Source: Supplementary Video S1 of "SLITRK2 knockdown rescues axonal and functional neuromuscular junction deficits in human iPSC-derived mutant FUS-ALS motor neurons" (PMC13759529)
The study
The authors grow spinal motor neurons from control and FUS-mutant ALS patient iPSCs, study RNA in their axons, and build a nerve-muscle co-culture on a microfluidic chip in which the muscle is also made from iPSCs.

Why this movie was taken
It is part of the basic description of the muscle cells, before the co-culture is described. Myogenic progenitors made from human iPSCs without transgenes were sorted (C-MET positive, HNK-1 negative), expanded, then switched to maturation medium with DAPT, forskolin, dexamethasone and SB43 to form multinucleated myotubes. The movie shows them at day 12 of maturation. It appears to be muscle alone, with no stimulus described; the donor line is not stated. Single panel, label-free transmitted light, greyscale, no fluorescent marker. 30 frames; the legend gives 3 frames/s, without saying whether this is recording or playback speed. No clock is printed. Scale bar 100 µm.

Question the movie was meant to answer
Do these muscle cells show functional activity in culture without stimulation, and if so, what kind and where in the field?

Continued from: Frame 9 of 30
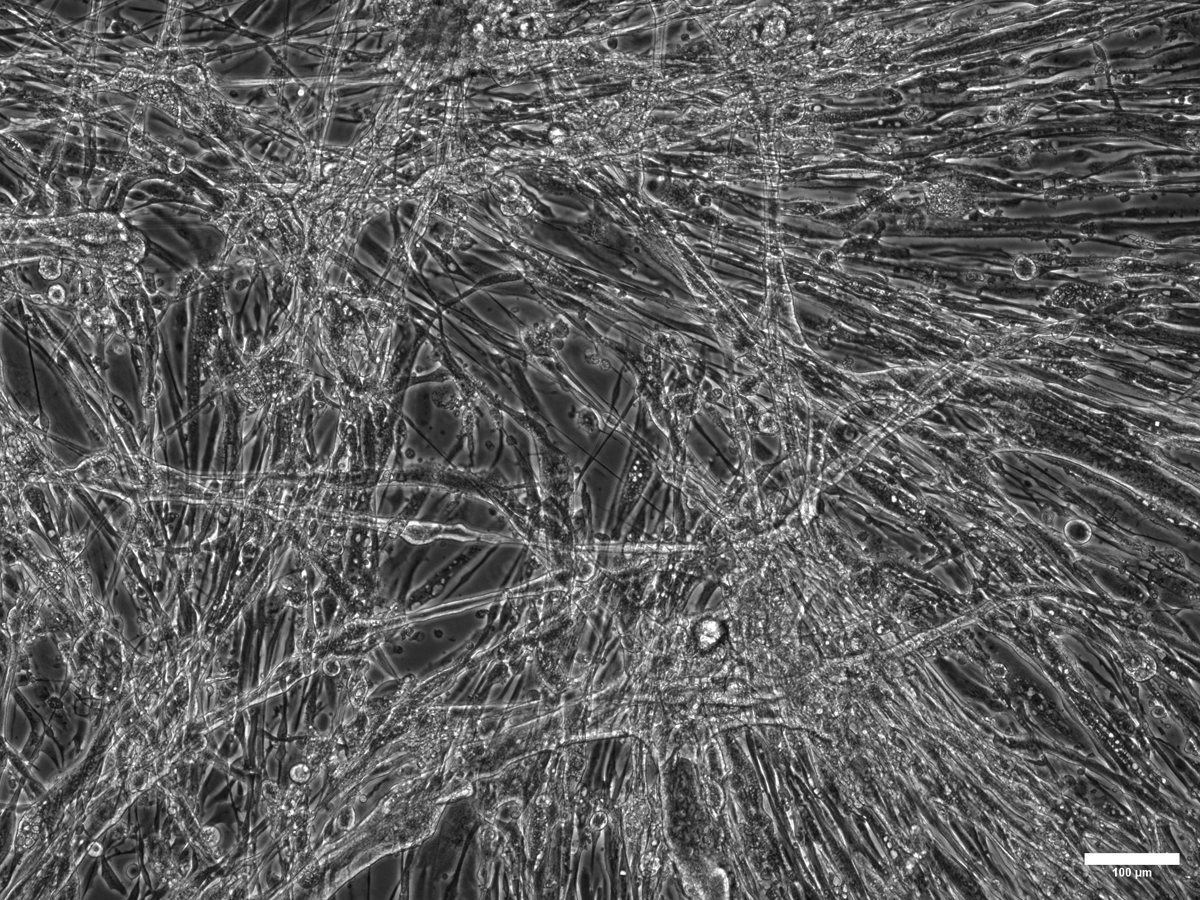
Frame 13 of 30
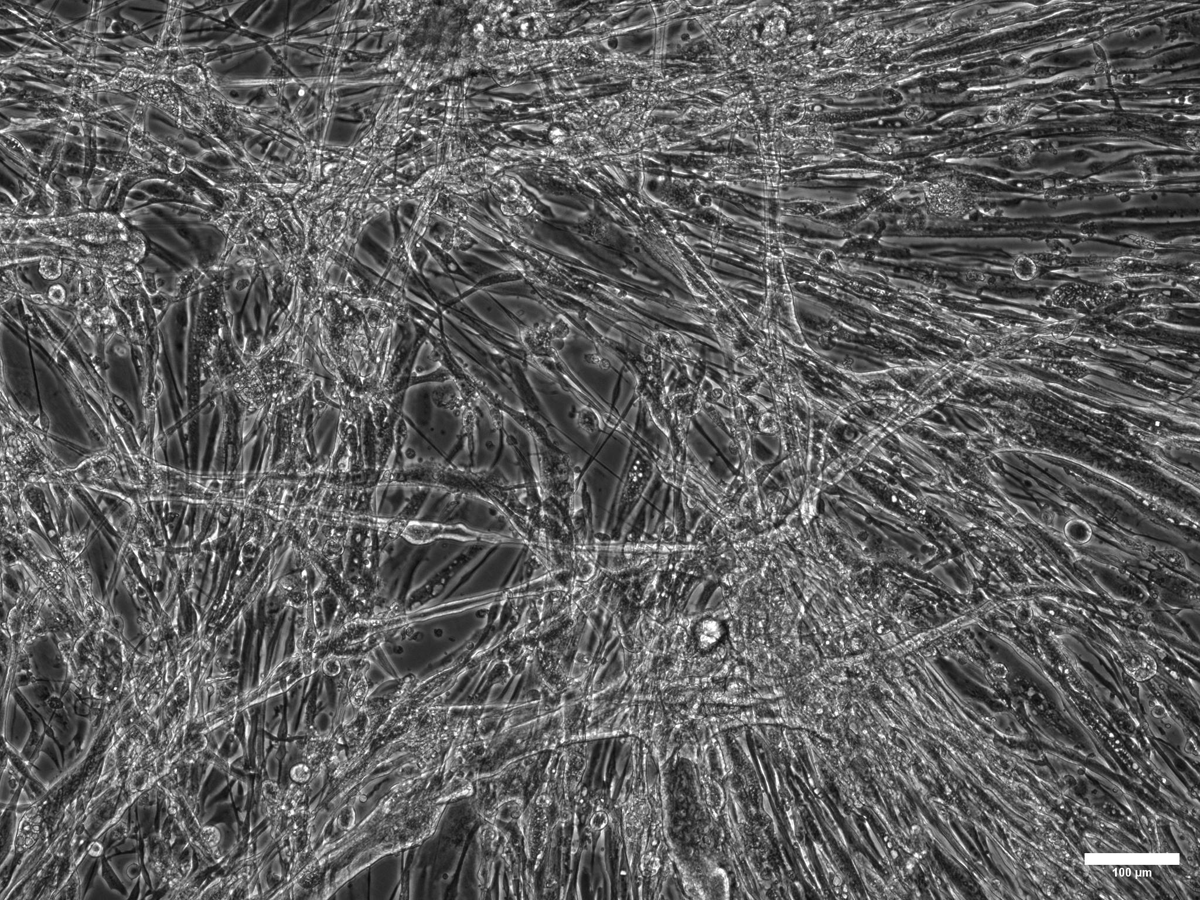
The junction's myotubes come close to rest over these four intervals, but not to complete stillness. At frame 11 the bright round body and the layers beside it are pulled about half a micrometre toward the horizontal tubes, and they slip back by frame 12. The shift is too small to judge in any one structure, yet its pattern over the whole junction matches the earlier twitches, so it is probably a fourth, very weak one. The thick tube's swelling stays compact and the outlying sheets are still.

Counted with it, the pulls fall at frames 3, 6, 8 and 11, so the firing looks almost regular while the visible movement fades. Fewer sarcomeres may be engaging each time. Alternatively, full twitches continue but are so brief that the frames now catch mainly their beginnings or ends. Subthreshold calcium activity would not show in this label-free movie.

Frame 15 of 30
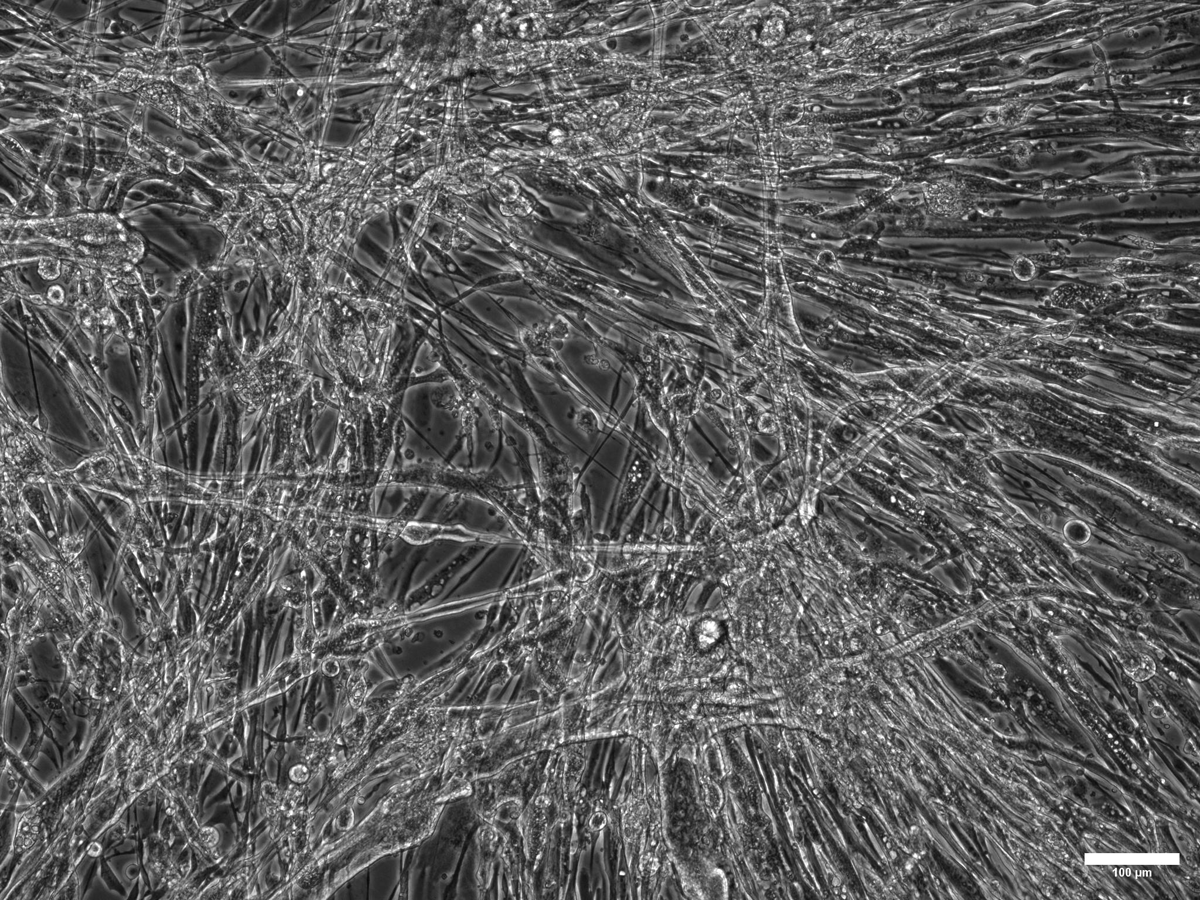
The junction's myotubes make at most another very weak pull. At frame 14 the bright round body and its surroundings shift about 0.4 µm toward the horizontal tubes, in the same pattern as the earlier twitches and three frames after the last weak one. By frame 15 they have returned. The larger movement at frame 15 is not contraction: the whole field, outlying sheets included, jumps together by about 1.2 µm, as a nudge to the dish or stage would move it.

The timing of the weak pull suggests that the fibres still fire at their earlier pace, with little force reaching the mat at the moments sampled. Weak calcium release would produce this, and so would brief full twitches falling mostly between frames. The thick tube's swelling keeps its compact shape.

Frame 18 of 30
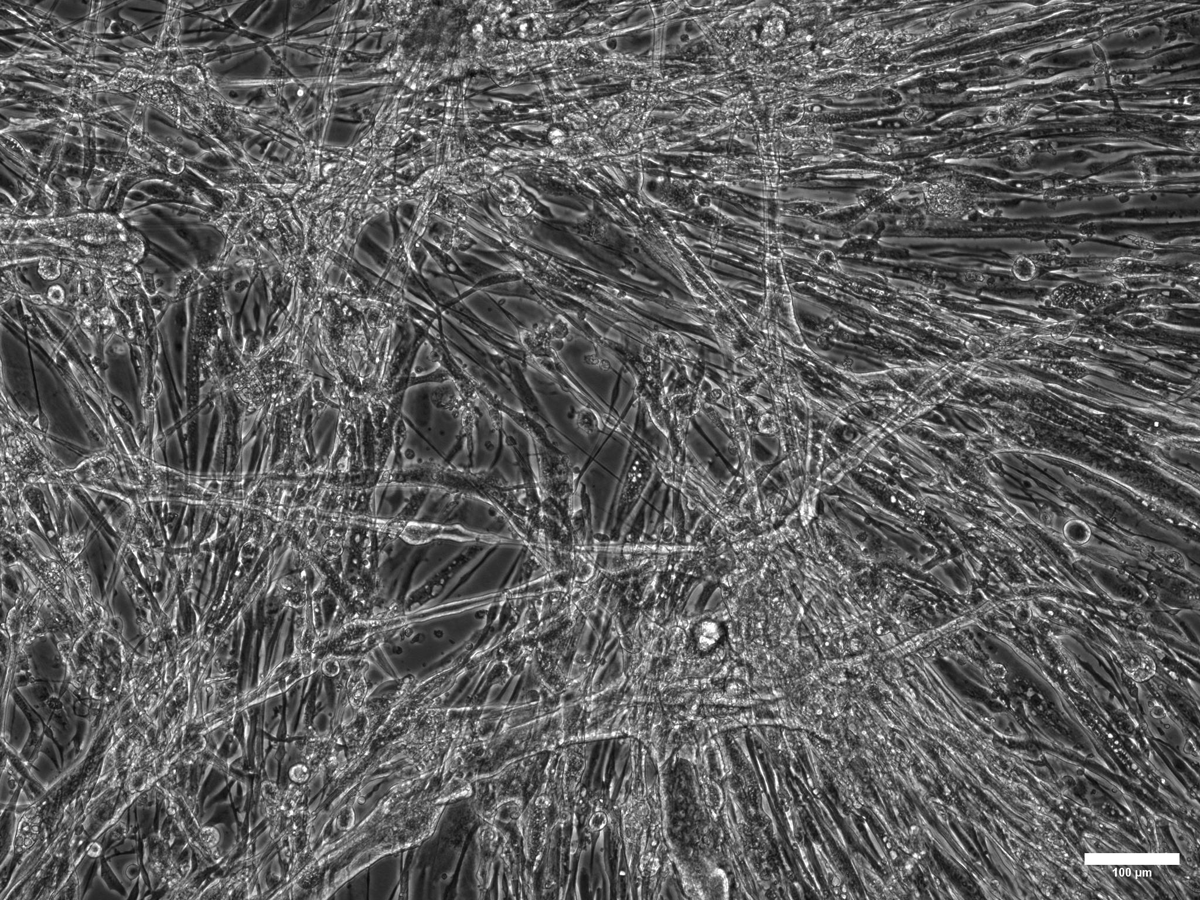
A weak pull builds up again in the junction's myotubes. From frame 16 to frame 18 the bright round body creeps a little over 1 µm toward the horizontal tubes; the knot and the layers below it follow by about half a micrometre. The thick tube's swelling is tugged outward by a fraction of a micrometre, too little to change its shape visibly. The pattern resembles the earlier twitches less closely than they resembled one another, but the direction is the same.

Spread over two intervals, the pull looks slower than the earlier twitches, as if only part of the fibre group were shortening. It could also be two weak events sampled in succession. Either way the contractile group has not fallen silent, and partial calcium release or incomplete recruitment is a reasonable guess that needs a calcium reporter to test. The outlying sheets hold still.

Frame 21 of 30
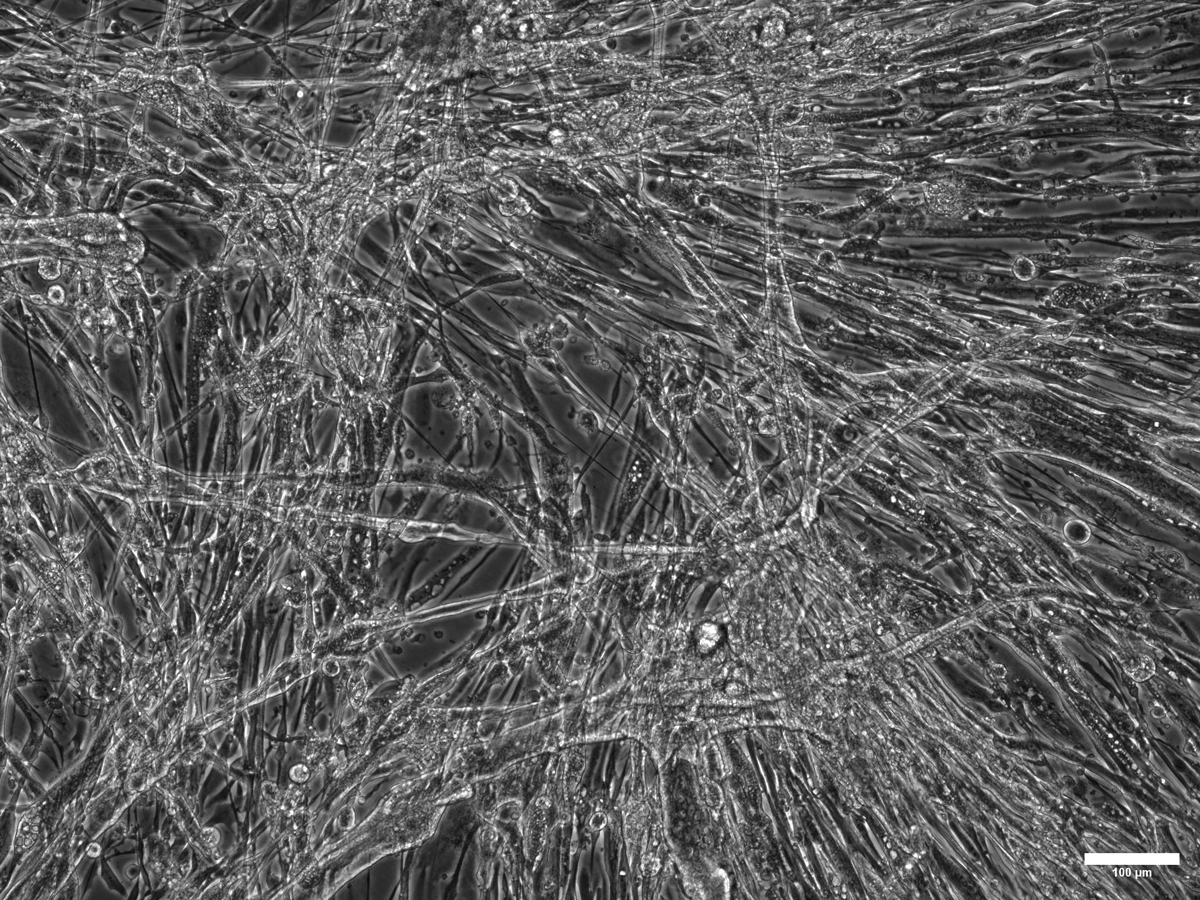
The junction's myotubes twitch strongly again. The weak pull of frame 18 is released by frame 19, the tissue rests through frame 20, and at frame 21 the bright round body is carried about 3 µm away from the spanning fibre toward the horizontal tubes. The knot moves about 2 µm, and the thick tube's swelling slims and slides outward by several micrometres, as at frame 3. The pattern over the whole junction is almost the same as in that first twitch, and the outlying sheets hold position.

The strength has therefore returned after a run of weak pulls, which rules out a lasting loss of excitability or contractile capacity. Calcium stores may have refilled, or more fibres may have been recruited. Alternatively the frame has simply caught a brief twitch near its peak. With no stimulus described, the fibres' own spontaneous depolarisation remains the likeliest trigger.

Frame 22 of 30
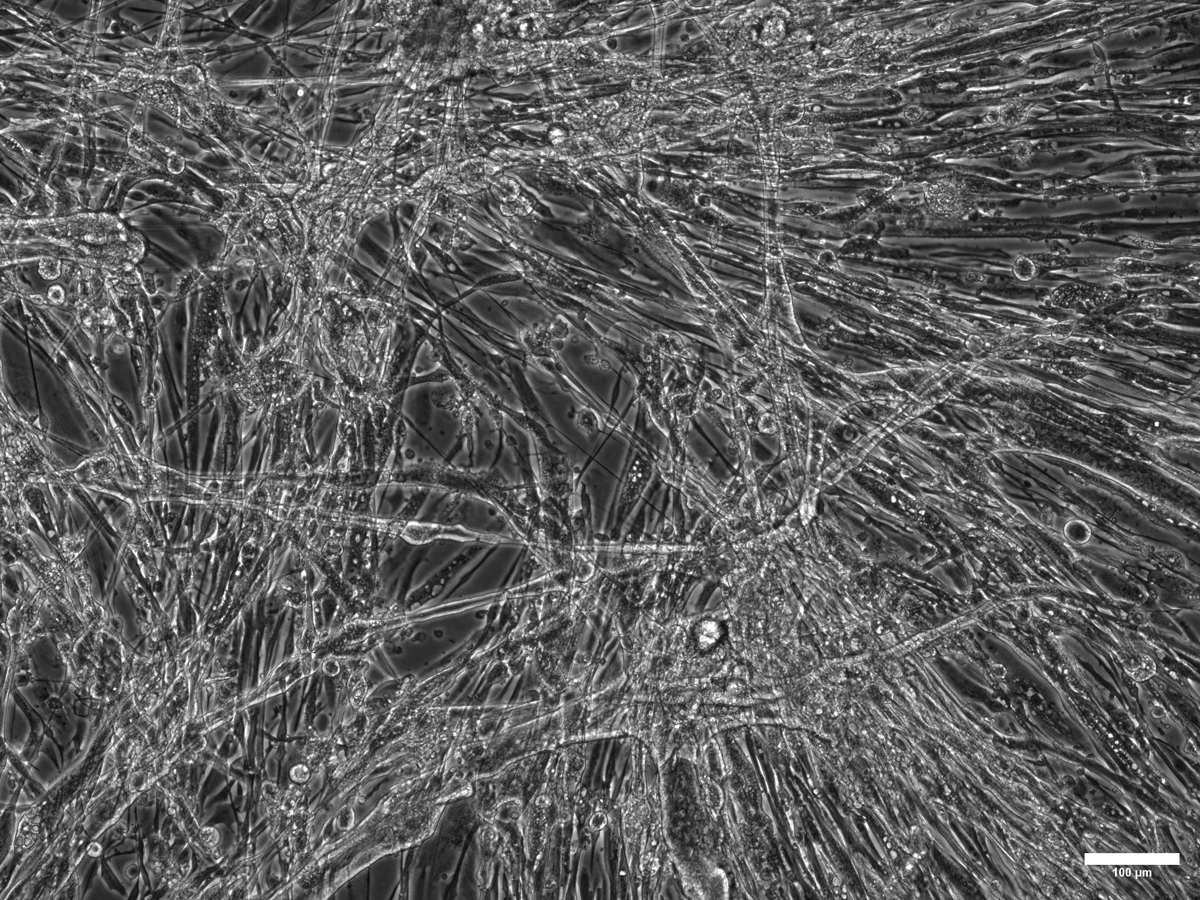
The twitch of frame 21 relaxes within one interval. The bright round body moves back about 3 µm toward the fibre spanning the upper side of the junction and regains its resting position. The knot returns with it, and the thick tube's swelling slides back and fills out again, with its narrow neck restored. The outlying sheets stay put.

All parts of the junction recoil together, so this is the release of a single pull, not a new one in another direction. Calcium has probably been returned to the sarcoplasmic reticulum and the stretched layer has sprung back. The full recovery after a strong twitch matches that after frame 3, so the elastic response of the mat has not visibly changed. If the roughly three-frame spacing of the pulls holds, another is due in about two frames.

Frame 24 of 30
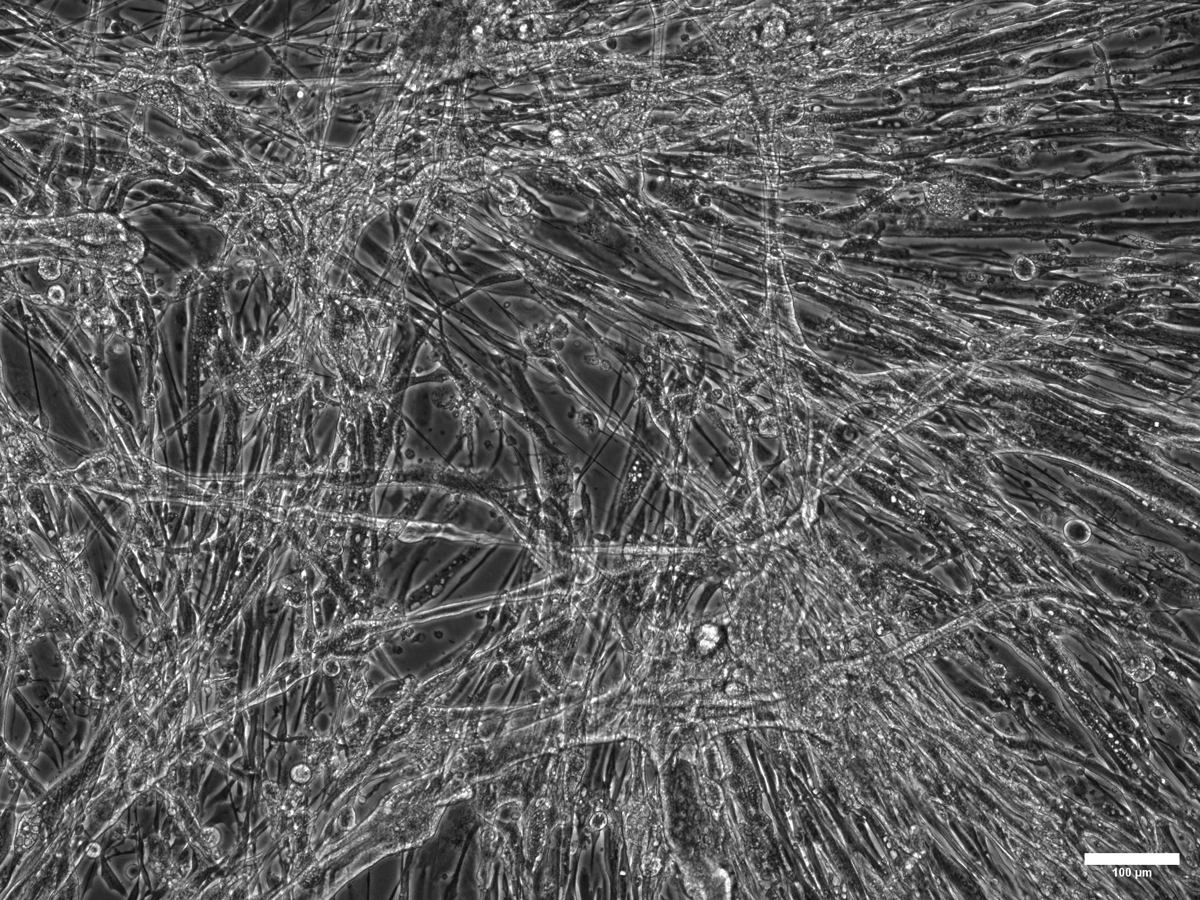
The myotubes rest at frame 23 and then make the strongest contraction so far. At frame 24 the bright round body is carried nearly 5 µm away from the spanning fibre toward the horizontal tubes, opening the gap beside it. The thick tube's swelling slims and slides outward by up to about 9 µm while the segment between it and the junction is drawn out. Tube and body move together, as in the earlier twitches, so there is no sign that the two sites are out of step.

The pull comes three frames after the previous one. It moves about half of the visible field by more than half a micrometre, fading along the tubes that radiate from the junction, while the sheets farthest out barely move. That reach fits force from one active group spreading through a connected mat, though several fibres firing together are possible. In rat myotube cultures, near-synchronous firing across a similar distance has been recorded and tentatively linked to electrical coupling (PMC5095645).

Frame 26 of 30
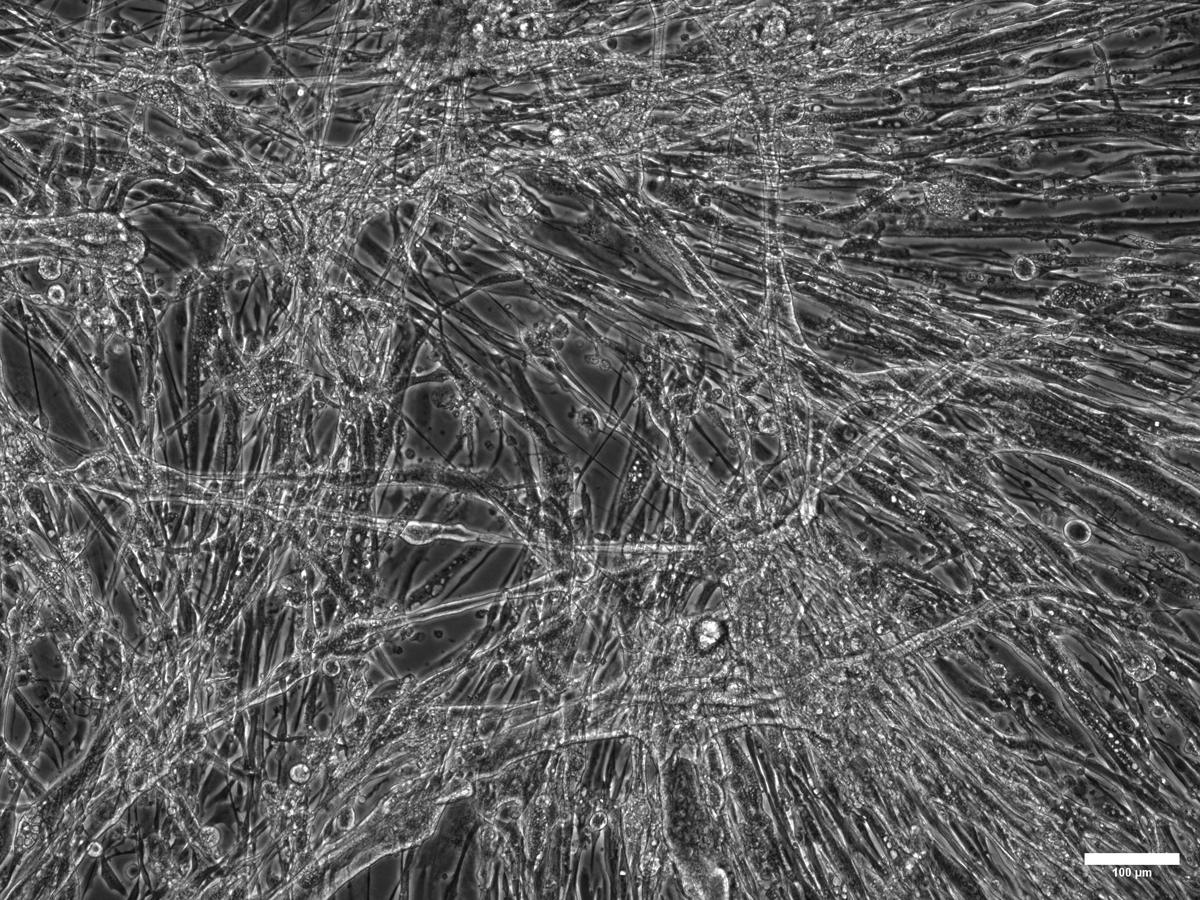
The strongest contraction relaxes in two steps. At frame 25 the bright round body has slipped back only about 1 µm and the thick tube's swelling is still drawn outward. By frame 26 the body has returned a further 3 µm or more toward the spanning fibre, the gap beside it has narrowed, and the swelling is compact again with its narrow neck. Both sites recover together, as expected when one contraction ends, and the outlying sheets stay put.

The earlier strong twitches were gone by the next frame, so this one lasted longer. A larger or repeated calcium release would need more time for SERCA to clear, and two firings close together could partly sum; either is a guess. An equally simple reading is that frames 24 and 25 fall on either side of one twitch's peak. The return to rest again shows no sustained tension.

